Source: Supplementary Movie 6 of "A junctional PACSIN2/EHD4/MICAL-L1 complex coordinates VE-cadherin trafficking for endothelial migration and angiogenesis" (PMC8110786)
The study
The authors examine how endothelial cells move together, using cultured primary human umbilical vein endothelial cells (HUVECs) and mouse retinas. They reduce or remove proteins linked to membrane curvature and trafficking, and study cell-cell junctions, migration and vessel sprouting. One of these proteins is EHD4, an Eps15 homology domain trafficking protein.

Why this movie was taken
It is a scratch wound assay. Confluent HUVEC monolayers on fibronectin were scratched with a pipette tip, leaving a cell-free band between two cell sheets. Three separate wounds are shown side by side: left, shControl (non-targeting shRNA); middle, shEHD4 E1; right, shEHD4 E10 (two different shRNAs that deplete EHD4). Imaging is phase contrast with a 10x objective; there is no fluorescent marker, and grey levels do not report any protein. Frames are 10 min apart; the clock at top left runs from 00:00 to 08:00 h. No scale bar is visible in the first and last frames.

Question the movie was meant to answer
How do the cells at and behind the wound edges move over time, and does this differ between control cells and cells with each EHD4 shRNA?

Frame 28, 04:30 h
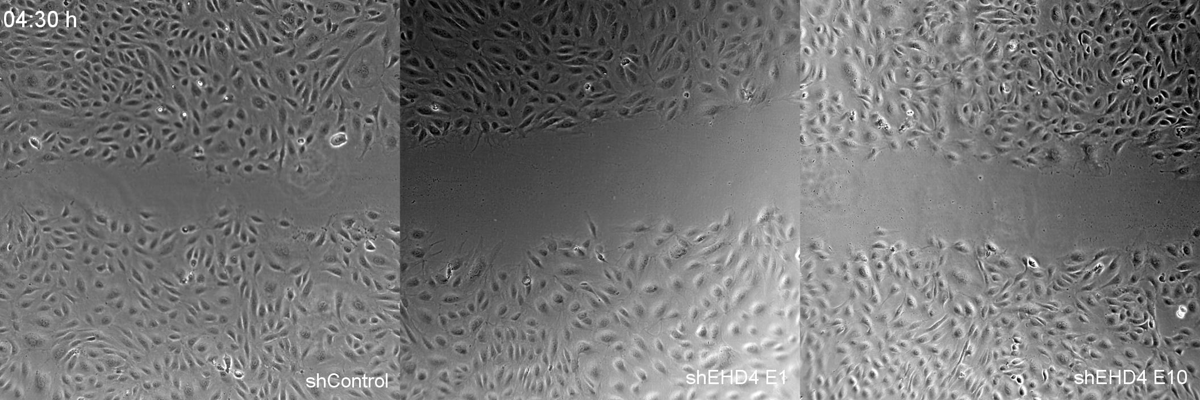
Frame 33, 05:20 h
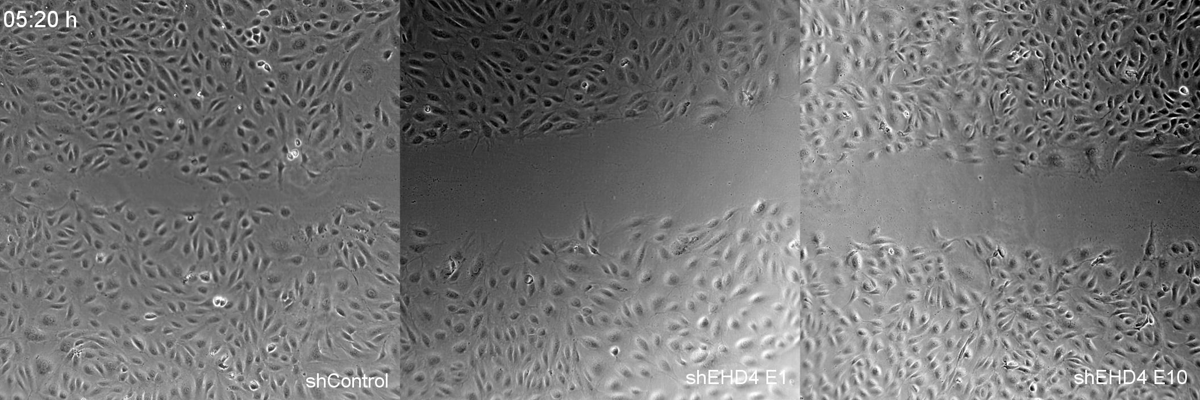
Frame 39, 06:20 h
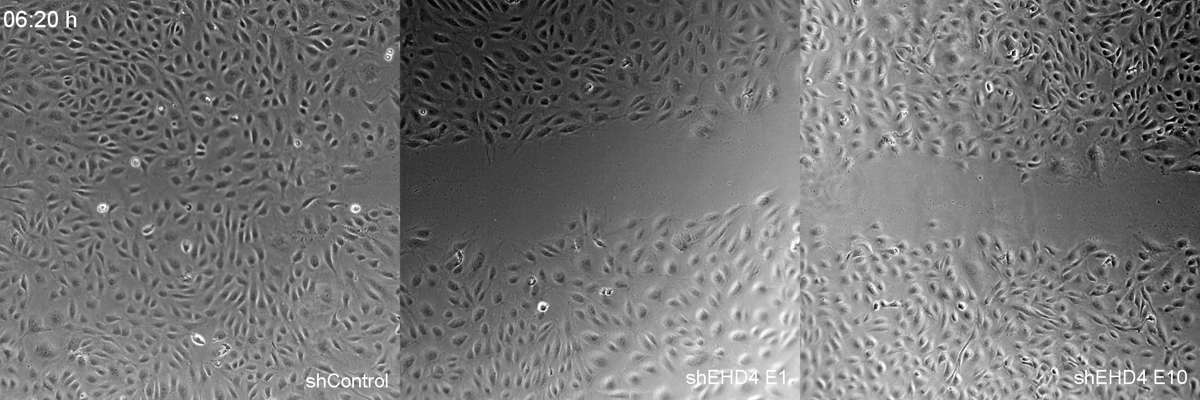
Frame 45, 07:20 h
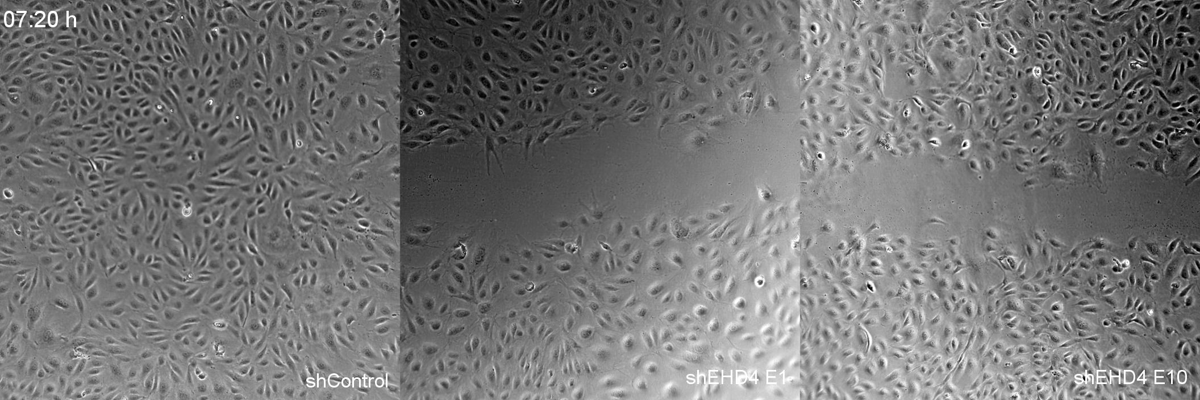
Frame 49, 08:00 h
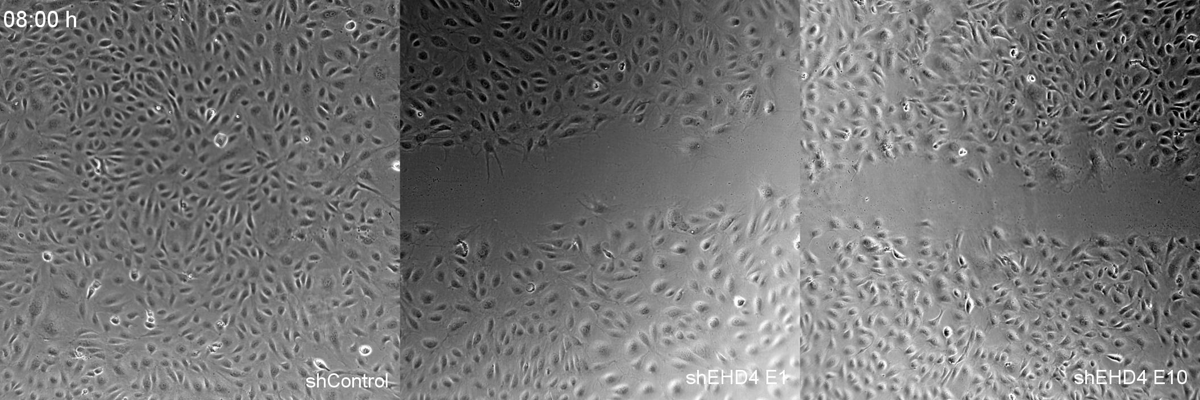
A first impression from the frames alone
Some depleted edge cells extend long straight spikes or finger fans instead of broad lamellae. In the frames, a lower shEHD4 E10 cell makes a long spike around 05:10-05:20. An upper shEHD4 E1 cell carries several slender straight processes from about 06:10 to the end, and a lower shEHD4 E1 cell opens a fan of fingers near 07:30. The clearest control protrusion is a wide, rimmed lamella. Inference: losing a membrane-remodelling ATPase may shift edge protrusion toward filopodia-like or microtubule-rich processes, or leave retraction fibres where trailing membrane is not recovered. Few cells do this, and sparse edges also favour long processes.

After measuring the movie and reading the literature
Spiky edge cells appear in a control wound too
A few vessel-lining cells lacking EHD4 push long thin spikes into the wound, but in a sister movie one control wound shows such spikes in all 12 edge strips sampled, so these movies cannot pin the spikes on losing EHD4.

When a sheet of endothelial cells is scratched, edge cells crawl in using broad thin sheets (lamellae), slender processes, or both. The first reader saw spikes and finger fans in EHD4-depleted wounds and suggested that EHD4 loss shifts edge cells from sheets to spikes. The deciding tests (density-matched replicate wounds, EHD4 rescue, cytoskeletal markers) cannot be run on these movies. The one available test, whether control edges do the same, came out against the suggestion.

The three named cells are real. An upper E1 cell grows two straight processes from about frame 34-37; over two hours the tips move about 23 px into the gap and the soma about 12 px, so they are growing forward and are not threads left behind. A lower E1 cell opens a fan of four to five fingers. The E10 spike appears as a broad sheet narrows and lasts only 20-30 min.

In Movie 1, the shControl wound carries long spikes and finger fans from the first frame. In shuffled, unlabelled tiles, slender processes were present in 12 of 12 Movie 1 control tiles, 7 of 12 for E1, 2 of 12 for E10 and 1 of 12 for the Movie 6 control (38, 16, 2 and 1 processes). An earlier round gave 12, 6, 1 and 4 of 12. Against my reading, E1 exceeds its own control late (p=0.010, though not early, p=0.31), and PACSIN2-D11 is spiky too. But the second EHD4 shRNA does not follow E1, and the two controls differ from each other even more. There is one wound per condition, the scorer had seen the movies, and Movie 1 may be at another magnification, so p values and cross-movie rates are only descriptive. That control cells make such spikes is not affected.

Seen, then: spikes in some cells of both depleted wounds and of both control wounds, at very different rates. Not tested: why. Lower local density is possible within Movie 6, where E1 is sparsest, but that is confounded with genotype, and a sparse-looking PACSIN2-E1 wound shows none.

The paper does not discuss these shapes in the passages searched, yet the dotted outline in Fig. 7a traces the E1 pair and fan. Its longer 'fingers' in depleted cells are cell-cell junctions (Fig. 6), a different structure. Branched HUVEC protrusions are already described (PMC5665473). What would be new is an EHD4 dependence, and the counts do not support it.

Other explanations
1. EHD4 loss shifts edge protrusion to spikes: about 8%. For: E1 7/12 v own control 1/12 tiles late. Against: E10 2/12; Movie 1 control 12/12; Movie 5 shEHD4 edge is lamellar in frames viewed. Deciding test (density-matched wounds, rescue) not available.
2. shRNA E1-specific, off-target or stronger knockdown effect, or poor condition of that well: about 5%. For: E1 only. Against: control cells make the same shapes; one wound. Relative knockdown of E1 and E10 was not examined here.
3. Image artefact: under 2%. Structures attach to cells, grow and move with them over many frames.
Form of the structures (separate question): not retraction fibres for the upper E1 pair, whose tips move outward ahead of the soma; the brief E10 spike may be partial collapse of a lamella. Filopodia v microtubule-rich branches cannot be told in 10x phase contrast.

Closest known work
Nearest opened: PMC5665473 (CLASP1, passages): HUVECs form branched protrusions regulated by microtubule growth and matrix, with wound-edge migration followed by 10x phase contrast. Same cell type and general kind of shape; differs in gene; no EHD4. Left as new: only an EHD4 dependence, which the counts do not support.
PMC8110786 (source, opened): same movie; Fig. 7a outlines the E1 spikes without comment.
PMC13404086 (passages): HUVEC scratch wounds after BAR-protein knockdown, cadherin fingers; nothing on EHD4-dependent edge spikes in the passages read.
PMC13282721 (EHD review, passages): cites the source for EHD4 in HUVEC migration; no EHD4-filopodia link in passages returned.
PMC7882613 (methods passages; abstract): Arp3 loss in fibroblasts abolishes lamellipodia and its title reports more filopodia; different gene and cell.
PMC4947187 (PACSIN2 at junctions): listing only, not opened.

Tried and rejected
Automatic wound-front tracing and dark-spot cell counts gave gap and rough relative density, but jump over spikes and fail after the control closes. An automated ridge count was planned and not run, because noise, debris and contrast differ between panels; shuffled tile scoring was used and recovered the visible E1 and Movie 1 control spikes. A density explanation across movies was considered and narrowed: magnification may differ and PACSIN2-E1 (0/12) contradicts it, though its low contrast may hide processes. The Fig. 7a bar suggests about 1.5 µm per pixel, unverified, so lengths stay in pixels. Literature searches found no EHD4 edge-spike paper.

